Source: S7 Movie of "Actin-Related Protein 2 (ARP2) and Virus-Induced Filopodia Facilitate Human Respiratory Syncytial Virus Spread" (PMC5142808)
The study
The authors infect cultured human lung epithelial A549 cells with RSV and examine what the actin-related protein ARP2 does in infection, using siRNA knockdown, virus titration, fixed-cell microscopy and live imaging.

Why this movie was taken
It is a magnified region from live confocal imaging of infected cells, to look closely at infected cells and their neighbours. No siRNA treatment is stated for this movie. All cells stably express LifeAct-TagRFP, which binds F-actin (red). The virus, RSV-GFP, carries an added GFP gene, so green reports viral gene expression inside a cell, not individual virus particles; green and red overlap looks yellow. MOI was 0.01. Single panel, one image about every 6 min, stated as 24 to 48 h post-infection; the printed clock (h:min:s) runs from 0:00:00 to 22:14:28, its zero presumably being about 24 h post-infection. Scale bar 10 µm. The colour bar labelled Time is not explained.

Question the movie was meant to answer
How do infected cells and neighbouring cells behave and interact over time, and does the GFP signal in any cell change?

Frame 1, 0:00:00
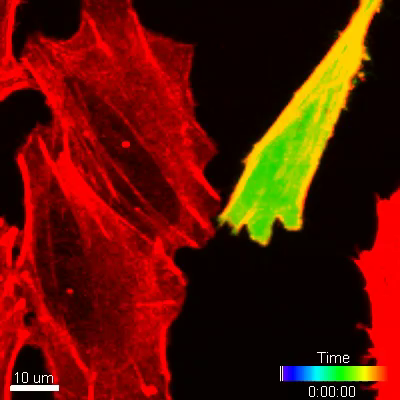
A549 cells are lung epithelial cells that crawl and hold their shape with F-actin: contractile stress fibres anchored to the substrate, and protrusions at the edge, where the ARP2/3 complex nucleates branched filaments. RSV is a negative-strand RNA virus whose polymerase transcribes its genes in the cytoplasm, so GFP reports that a cell is expressing the viral genome. At MOI 0.01 only about one cell in a hundred should be infected at first, so the movie can ask how an infected cell behaves among GFP-negative neighbours, and whether any of them later turns GFP-positive.

About a day into infection, one cell is already expressing viral genes strongly, its cytoplasm filled with GFP. It is elongated and probably polarised, with a narrow process at one end and a broad, lobed end whose corner nearly touches a neighbour. Short projections stud its flanks, and LifeAct marks its dense actin cortex. The neighbours to its left are well spread, with thick stress fibres and dark, LifeAct-poor ovals that are probably nuclei. Another neighbour has such strong LifeAct signal that its interior is saturated. None shows detectable GFP, which means no visible viral expression yet but does not exclude early infection. Direction of movement cannot be judged from one frame.

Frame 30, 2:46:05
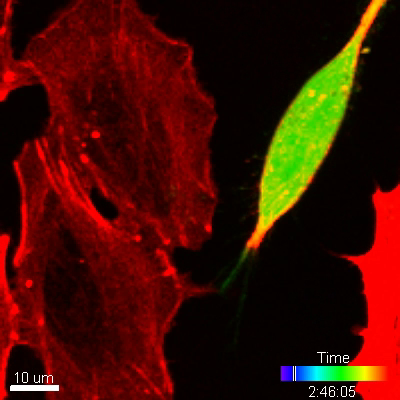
The infected cell reaches both neighbours with filopodia and leaves GFP-bearing material on one of them, while its broad end advances and then withdraws. From about 0:17 its flank touches the cell above, and by 1:49 fine GFP- and LifeAct-containing filopodia bridge to it. By about 2:05 GFP puncta sit within that neighbour's outline, and they persist as the filopodia thin; they could be filopodial tips, shed membrane or taken-up material, and GFP does not show that they carry virus. RSV-induced filopodia are known from other work to aid spread between A549 cells (PMC8781601).

Meanwhile one rounded tip gains nearly 30 µm by 1:49, probably by actin assembly with new adhesions behind it, holds until about 2:23, then withdraws about 26 µm in 23 min. Strands left on the substrate are most likely retraction fibres. LifeAct concentrates in the stump and the body shortens into a thick spindle.

At 2:11 to 2:23 a GFP-bearing filopodium also reaches the lower-left neighbour, which grows a LifeAct-rich spike along it; they still meet at 2:46. Stress fibres in both neighbours have thinned and a gap has opened between them. Neither shows diffuse GFP, so viral expression in them is not yet evident.

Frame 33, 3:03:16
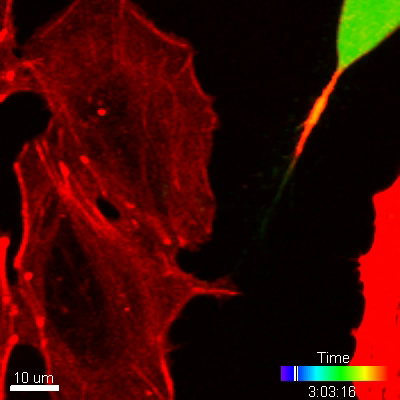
The infected cell is now moving bodily away from its neighbours, so the earlier withdrawal was the start of a reversal: its former front has become its rear. The base of the cell body travels about 36 µm in 17 min, roughly 2 µm/min, with no slowing. A single elastic recoil should decay, so sustained actomyosin contraction, perhaps with pull from the opposite process, is more likely, though that end has left view.

The rear tip moves only about 20 µm, so the stump is drawn into a 20 µm tail. LifeAct dominates there while the GFP-rich cytoplasm stays mostly in the body, suggesting a contracted actin bundle still tethered by adhesions. The retraction fibres lengthen behind it; one still runs to the lower-left neighbour's spike until about 2:57, then fades.

That spike fans out, then re-forms as a thick F-actin bundle about 5 µm further into the vacated space; the saturated neighbour withdraws its thin spike. The GFP puncta stay on the cell above after the infected cell has left it, with some now lying several µm in from its edge, as capture or uptake would produce. Neither cell gains diffuse GFP, so the contacts have produced no visible viral expression yet.

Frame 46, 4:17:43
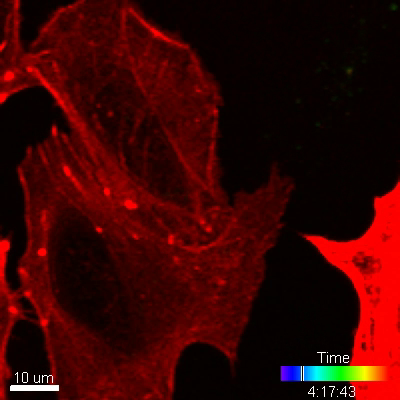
The infected cell leaves the field, and two GFP-negative neighbours push into the space. Its retreat is stop-and-go: the body slips back several µm before going. The tail shortens to a stump while GFP-bearing beads swell on the strands behind it, probably pearled membrane tethers or migrasome-like vesicles holding cytoplasm. The large beads are still there at 3:37 and gone by 3:43, when a cloud of fine specks lies along the track; most of these go by 3:49. Bursting, detachment and uptake remain possible, and GFP alone does not show that they carry virus.

Between 3:43 and 4:00 the lower-left neighbour turns its spike into a broad lamella reaching about 20 µm further, then slows and roughens its edge. Its fine, bundle-poor LifeAct texture suggests a branched, ARP2/3-driven sheet. It also closes the gap with the cell above. The saturated neighbour extends a tapered protrusion about 13 µm, which nearly meets this lamella, perhaps joined by a faint thread. Freed space or lost contact inhibition could explain both advances. The cell above keeps GFP puncta until about 4:06, but neither it nor the other neighbours shows diffuse GFP.

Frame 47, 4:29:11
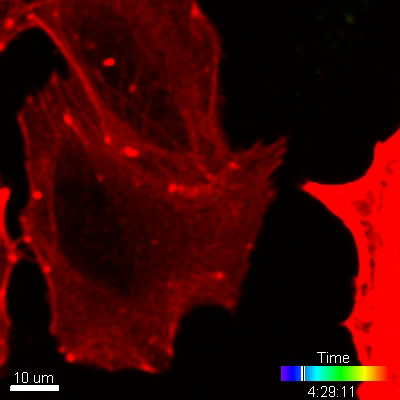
The lower-left neighbour's advance into the vacated space has stalled and its lamella is pulling back. All cells and substrate remnants shift together by about 11 µm, so this is a field jump, not migration. Relative to the other cells, the lamella loses its long spike, its upper edge retreats roughly 3 to 6 µm over about 11 min, and ribs stand out at the tip. Branched-actin growth has probably fallen behind retraction, leaving bundles held by adhesions, although the image also becomes smoother and less noisy at the jump, so the change of texture is less certain than the retreat. The same cell fills in its lower concave edge by about 3 µm, so the retreat is local.

The saturated neighbour's protrusion holds, withdrawing only about 1 µm. The gap between the two therefore widens from about 3 to 5 µm, with no thread visible, which weakens the case for a connection.

Faint GFP specks keep their arrangement where the infected cell had been, so not all its material disappeared; these look like substrate-bound remnants. No neighbour shows diffuse GFP.

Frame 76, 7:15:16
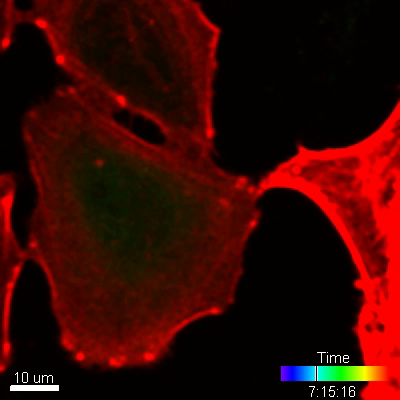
The lower-left neighbour is now expressing viral genes, and the cell above has begun to. Diffuse GFP in the lower cell leaves background at about 5:10 and climbs steadily, strongest over the cell centre and probably including the nucleus, as expected for freely diffusing GFP made inside this cell. The cell above follows from about 5:50 and reaches each brightness roughly 40 to 90 min later.

The infected cell's strand met the lower neighbour only about 2.5 to 3 h before GFP appeared, so infection there probably came earlier, from the original inoculum or contact before filming. The cell above was touched earlier and kept GFP puncta, yet lights up second, which also argues against those contacts setting the timing. In other work RSV-GFP-positive A549 cells were counted at 8 h (PMC13595987).

The saturated neighbour sends fine filopodia across the gap from about 4:34, and after 6:18 a tapered process that touches by about 6:40. It stays at background GFP where its actin is not saturated, so it is not a source.

The lower cell meanwhile loses its ragged ribs and gains actin-lined edges. A hole about 11 µm long opens beside the cell above after 6:46, crossed by threads, suggesting local loss of contact under tension.

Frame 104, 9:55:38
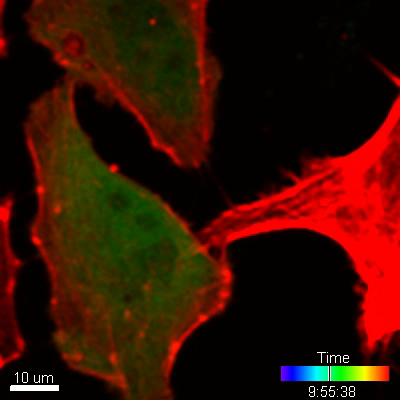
Viral gene expression is accelerating in the lower cell and rising close behind in the cell above. GFP climbs in both, and after about 9:00 the lower cell's rate roughly doubles while GFP spreads into its thinner periphery. Cell narrowing may concentrate it somewhat, but continued viral transcription and translation probably dominate. The upper cell trails by about 1 to 1.5 h. That is too short for a full round of spread between them, so similar-time infection from a shared source is likelier.

Their shared border breaks down in steps. The hole opens at its right end by 7:43, but from 8:12 the upper cell re-extends a tip that touches the meeting point of the lower and saturated cells until about 9:10. It then shrinks back to a fine thread on the saturated neighbour. At the far left, contact thins to threads by about 9:10 and is re-made at 9:55. Around 7:55 to 8:01 the lower cell pushes out a GFP-filled, LifeAct-poor lobe away from the upper cell, which lengthens into a process leaving view. Contraction or infection-weakened adhesion could explain the separation.

The saturated neighbour extends and broadens its bundle-rich protrusion by roughly 15 µm, staying against the retreating cell. It stays at background GFP, so contact has not yet produced visible infection.

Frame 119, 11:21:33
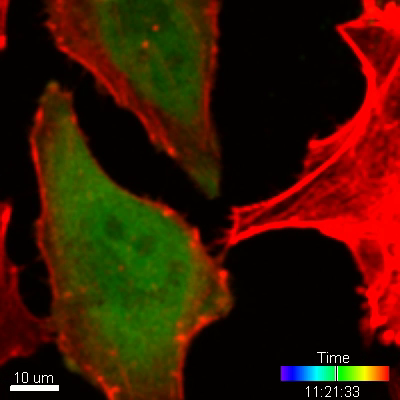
Viral gene expression keeps rising in both GFP-positive cells, steadily rather than in a jump. In the lower cell, GFP fills a central oval containing two dark spots, probably a nucleus with nucleoli that exclude it, which supports freely diffusing GFP.

The last contact between these cells is dynamic. It breaks or nearly breaks by 10:12, re-forms around 10:52 to 11:10, then parts again, so adhesion is weak but not abolished. From 11:10 the upper cell pushes out a GFP-filled, LifeAct-poor tip, about 7 µm long by 11:21. Pressure-driven, bleb-like extension or a thin actin sheet could explain it.

The saturated neighbour's protrusion withdraws roughly 8 µm and splays its end, still tethered to the lower cell by fine threads. Its other spike lengthens into a broad corner, and a thick actin arc spans the concave edge between them, suggesting contraction between adhesions. A small ruffle crosses that arc by 11:21. Even as its interior becomes less saturated, GFP remains undetectable.

The far-left neighbour, also without clear GFP, advances late and nearly touches the lower cell.

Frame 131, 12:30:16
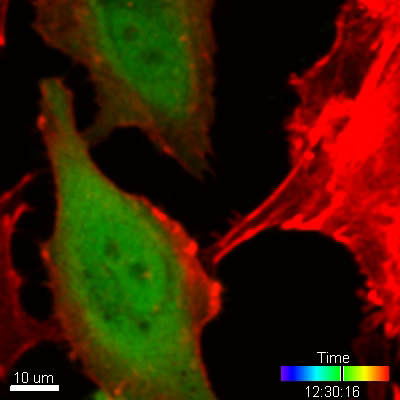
The saturated neighbour switches from pulling to pushing. For most of the hour its actin arc straightens and its protrusion narrows to a taut bundle still reaching the lower cell, as contractile tension would produce. A spike then breaks from the arc by 12:18, and within about 11 min a ragged sheet pushes roughly 10 µm past the edge while the smooth cable breaks up, probably through branched ARP2/3-driven assembly. It still shows no clear GFP.

Viral expression keeps rising in both GFP-positive cells. The upper cell withdraws its tip by about 4 µm; from about 12:07 its flank sends out a thin, GFP-containing sheet that meets the lower cell's neck by 12:30, restoring contact.

In the lower cell, an actin-lined bulge appears at the edge at 11:32, then a 3–4 µm GFP-excluding vacuole at 11:44. The vacuole travels about 16 µm inward and appears to shrink, which fits a macropinosome. RSV can enter by macropinocytosis, but this cell was already infected, so this is not evidence of entry.

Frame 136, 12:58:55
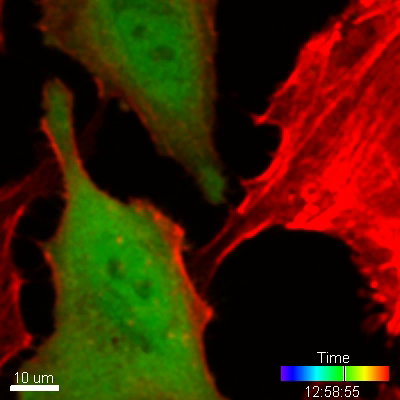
The lower cell abruptly spreads beyond its lower-left border. A GFP-rich, LifeAct-poor lobe stands outside an actin rim at 12:36, and by 12:41 its contents look continuous with the cell body. A short actin seam inside at 12:47 is gone by 12:53. A pressure-driven bulge leaving old cortex behind, or the cell's own process folding back, could explain this. RSV F protein can also fuse cells, but no second nucleus is visible, so fusion is only a possibility.

The upper cell's restored contact is brief: its sheet thins to a thread by 12:36 and parts by about 12:47. Its GFP-filled, LifeAct-poor tip regrows roughly 5 µm, ending 3–4 µm from the saturated neighbour.

That neighbour keeps advancing, about 7–8 µm in places, while its ragged edge consolidates into concave arcs between spikes and parallel bundles fill the new area, suggesting that adhesions and contractility follow protrusion. It remains without clear GFP despite faint strands to the lower cell.

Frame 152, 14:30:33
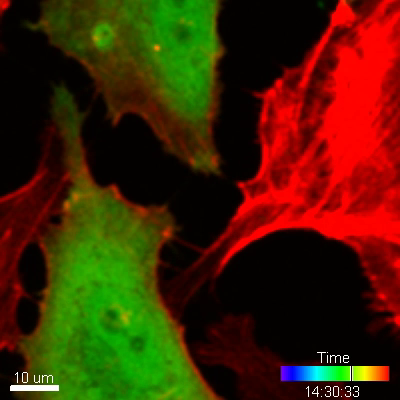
The upper infected cell keeps pushing out soft protrusions and turning them contractile. Its GFP-filled, LifeAct-poor tip nearly touches the saturated neighbour at 13:16, then withdraws about 6 µm and gains actin at its margin, as a bleb-like protrusion recovering its cortex would. From 14:01 its flank pushes out GFP-filled lobes while the lower cell's neck blebs opposite; the flank spreads into a sheet that meets, or nearly meets, the neck at 14:13 to 14:19, then pulls off into a concave edge by 14:30.

This cell also collects debris. A free LifeAct-bearing particle lies left of the neck at 13:27, crosses to the upper cell's flank by 13:44, about 20 µm in 17 min, and then moves inward under its edge, so it comes from outside rather than being the cell's own actin. Engulfment is likely, though one plane cannot exclude surface retention. A 4 µm GFP-rich ring at 14:30 may be a macropinocytic cup.

The lower cell's nucleus moves about 10 µm away from its neck while its right flank draws in, leaving threads to the saturated neighbour. GFP remains strong in both infected cells.

GFP-negative cells close in: the saturated neighbour fills its concavity by about 4 µm, the far-left cell reaches the lower cell's neck, and another cell's dim, fingered lamella enters below.

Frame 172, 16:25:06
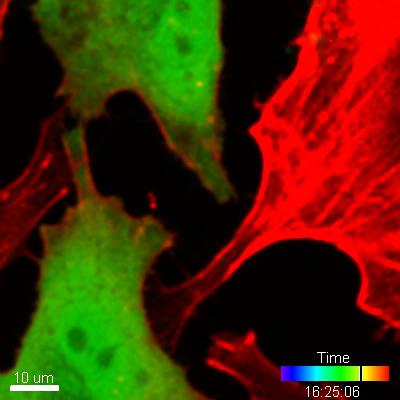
The upper infected cell re-extends toward the infected cell below, first by blebbing. Its flank stays smooth until 15:45. By 16:07 two rounded, GFP-filled, LifeAct-poor lobes stand about 10 µm beyond it, probably pushed out by cytoplasmic pressure where the cortex is weak. By 16:25 they have become an actin-edged sheet that meets, or nearly meets, the lower cell's neck. The GFP ring was gone by 14:47, so it was transient. Its other tip lengthens about 6 µm into a tapered process. GFP remains strong in both cells.

The lower cell's nucleus shifts about 8 µm, mainly leftward, while its right flank draws in. The far-left cell loses its broad contact with this cell's side; a LifeAct-rich protrusion, probably its own, crosses the neck at 15:10 and soon thins away.

The saturated neighbour's core gives way after 15:10 to aligned stress fibres for about an hour, so real flattening or movement of the cell body now seems likelier than focus alone. GFP specks overlap its edge, perhaps as adhering remnants, but its cytoplasm shows no clear GFP.

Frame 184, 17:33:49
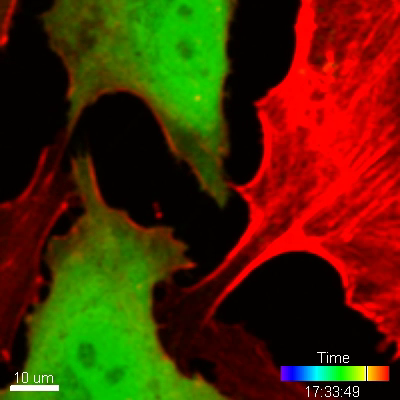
The two infected cells keep blebbing and respreading, and their contacts shift to GFP-negative neighbours. The upper cell's sheet pulls off the lower cell's neck by 16:48, leaving threads and a concave, actin-lined edge. A rounded, GFP-filled lobe swells at that corner at 17:10, then becomes a tapered process meeting, or nearly meeting, the far-left cell. The lower cell does likewise: a smooth, LifeAct-poor lobe pushes out 5–6 µm by 16:48, and by 16:59 it is a dimmer, actin-edged, ragged sheet, probably as cortex rebuilds and adhesions form.

The upper cell's other tip reaches the saturated neighbour at about 16:36. A thin LifeAct strand persists between them and thickens into a spike by 17:33, while the neighbour's ruffled edge consolidates into taut arcs, suggesting an adhesion bearing tension. Below, another GFP-negative cell exchanges its spikes for a broad lamella that reaches both the saturated and lower cells. No neighbour shows clear GFP, but an hour of contact is probably too short for new infection to become visible.

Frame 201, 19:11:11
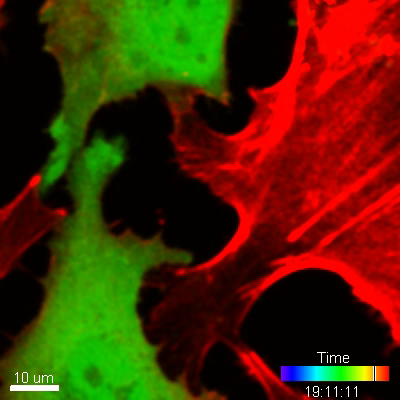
The two infected cells turn back toward each other through rapid blebbing, after first losing ground. The lower cell's neck shortens by roughly 10 µm until 18:54, and the far-left cell's thin LifeAct sheet and thread on the upper cell are lost. By 19:11 both cells have pushed out GFP-filled, LifeAct-poor lobes and meet or overlap at the neck, the lower one regaining over 10 µm in 17 min. Such speed with little cortical actin favours pressure-driven extension. The boundary is unclear, but one plane cannot show fusion. The lower cell's right arm forms a similar lobe at 18:36, gone by 18:54.

The saturated neighbour follows the upper cell's retreating tip, which withdraws about 20 µm. From 18:25 its contact spike becomes a ribbed sheet, ending more than 10 µm further forward, probably by branched-actin growth on new adhesions. Meanwhile its thick bundles separate from the concave arc and end bluntly, perhaps at focal adhesions, suggesting tension is being redistributed. Despite sustained contact, no neighbour shows clear GFP.

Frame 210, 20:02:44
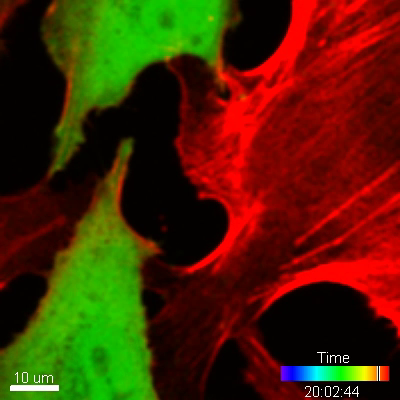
The two infected cells meet broadly but then part, which argues against lasting fusion. Their lobes form one wide GFP-rich neck from 19:22 to 19:34. It narrows by 19:45 and has split by 19:57, leaving threads and then a gap of about 7 µm. The lower cell keeps a tapered, actin-edged process, as contraction against a weak junction would produce. The upper cell's other extension thins to a tether with a GFP-bearing bead over the far-left cell, then shortens into a ragged process. The far-left cell spreads a dim, thin lamella into the opening, reaching the lower cell.

The saturated neighbour tightens its hold on the upper cell and also collects infected-cell material. From 19:45 its actin-rich arm bridges to the upper cell's tip, nearly enclosing the remaining gap. A GFP bead in the open space meets its edge at 19:22 and lies within its outline by 19:28. A bead, probably the same one, sits in the gap beside the upper cell's tip at 19:51 and over the neighbour again at 20:02. Capture on the surface and uptake cannot be told apart.

Its cytoplasm is now about 3 to 4 grey levels of 255 in GFP, up from about 1 earlier and slightly above the cell below it. That is too little to call expression.

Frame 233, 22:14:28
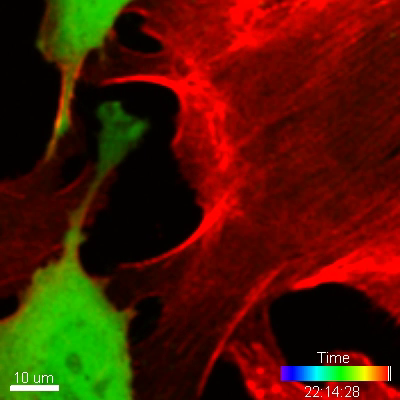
The saturated neighbour now shows a faint, cell-wide GFP haze, which may be the start of viral expression. The haze grows from about 3 to 4 grey levels at 20:02 to about 6 or 7 at 22:14, while the cell below it stays near 3 and the far-left cell near 4. It is strongest over the neighbour's centre, furthest from the bright cells, so glare from them does not explain it. It matches the lower cell's level at about 5:45 to 6:00, but it ends too weak to prove infection. Its onset some 13 h after contact with the lower cell would allow spread between them, but infection from outside the field would fit too. The captured GFP bead is carried about 25 µm inward over nearly two hours, at roughly 0.2 µm/min.

The lower infected cell spreads a new protrusion while its body withdraws. Its spike becomes a GFP-filled, LifeAct-poor knob by 21:28 and a thin fan about 10 µm wide by 22:14, probably inflated by cytoplasmic pressure and then held by adhesions; the shaft thins to a LifeAct-lined stalk.

The upper infected cell pushes a lobe toward the lower cell's neck by 20:48, then draws it into an actin-rich tail after 21:51 as its body leaves view. The saturated neighbour closes the enclosed gap by 20:25, follows it and strings an actin arc toward it; a hole opens in their contact by 21:28.

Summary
A549 cells move by balancing F-actin protrusion, adhesion and actomyosin contraction, while RSV's polymerase transcribes its genes, including GFP, in the cytoplasm. At 0:00 one elongated cell already expressed GFP strongly beside GFP-negative, stress-fibre-rich neighbours. Its filopodia reached the cell above and, from about 2:11, the lower one, leaving GFP puncta on the cell above. It extended a tip nearly 30 µm, withdrew it before 2:46, and had left view by 4:17, shedding strands and beads. The neighbours' stress fibres thinned, and they moved into the space.

Diffuse GFP then rose in two of them, from about 5:10 in the lower cell and about 5:50 in the one above, which stayed roughly an hour behind. As expression climbed, their shared border largely came apart. Until the end they repeatedly rejoined and separated, often through smooth, LifeAct-poor lobes that later gained actin edges or drew into tails. The saturated neighbour spread by ruffles and bundle-rich sheets, set actin arcs across its concave edges, collected a GFP bead, and ended with a faint GFP haze.

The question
The movie answers clearly how the cells behave: they extend, touch, withdraw and re-form contacts within minutes to hours. It also shows clearly that GFP changes: two initially negative cells (0:00, 4:29) are positive by 7:15 and bright by 12:30 and 16:25.

It answers only partly whether contact transmitted infection. The first infected cell touched both, and two adjacent conversions at MOI 0.01 make local spread plausible. But in the lower cell GFP followed filmed contact by only about 3 h, and the cell touched first converted second, so infection probably came earlier. The saturated neighbour stayed at background through about 15 h of the clock, then rose slowly to a haze like the lower cell's first hour of GFP. It may be a third conversion, late enough to follow contact with the lower cell, but the movie ends before that can be decided.

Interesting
1. Infected cells often extend as GFP-filled, LifeAct-poor lobes (16:07, 19:11, 21:28), whereas the saturated neighbour mainly ruffles. But mock-infected cells in a companion movie also form rounded, LifeAct-poor lobes, so blebbing is not specific to infection. RSV could still change its rate. Test: compare bleb rates in many infected and mock cells, with myosin II or ARP2/3 inhibition and membrane and ezrin markers.

2. Infected cells leave GFP-containing material on others: filopodial puncta on the cell above (2:05 onward), and a bead the saturated neighbour picks up (19:22) and carries inward. Such transfer might carry virus. Transfer is visible; infectivity and uptake are unknown. Test: label F or N protein, use an acid wash or a quenching dye to separate surface from internal GFP, and follow recipients with neutralising antibody present.

3. The two converting cells lose their shared border as GFP rises, while the saturated neighbour keeps tense contacts. Infection may loosen junctions or alter contractility, but ordinary migration fits too. Test: image E-cadherin and measure traction in infected-infected, mixed and uninfected pairs.

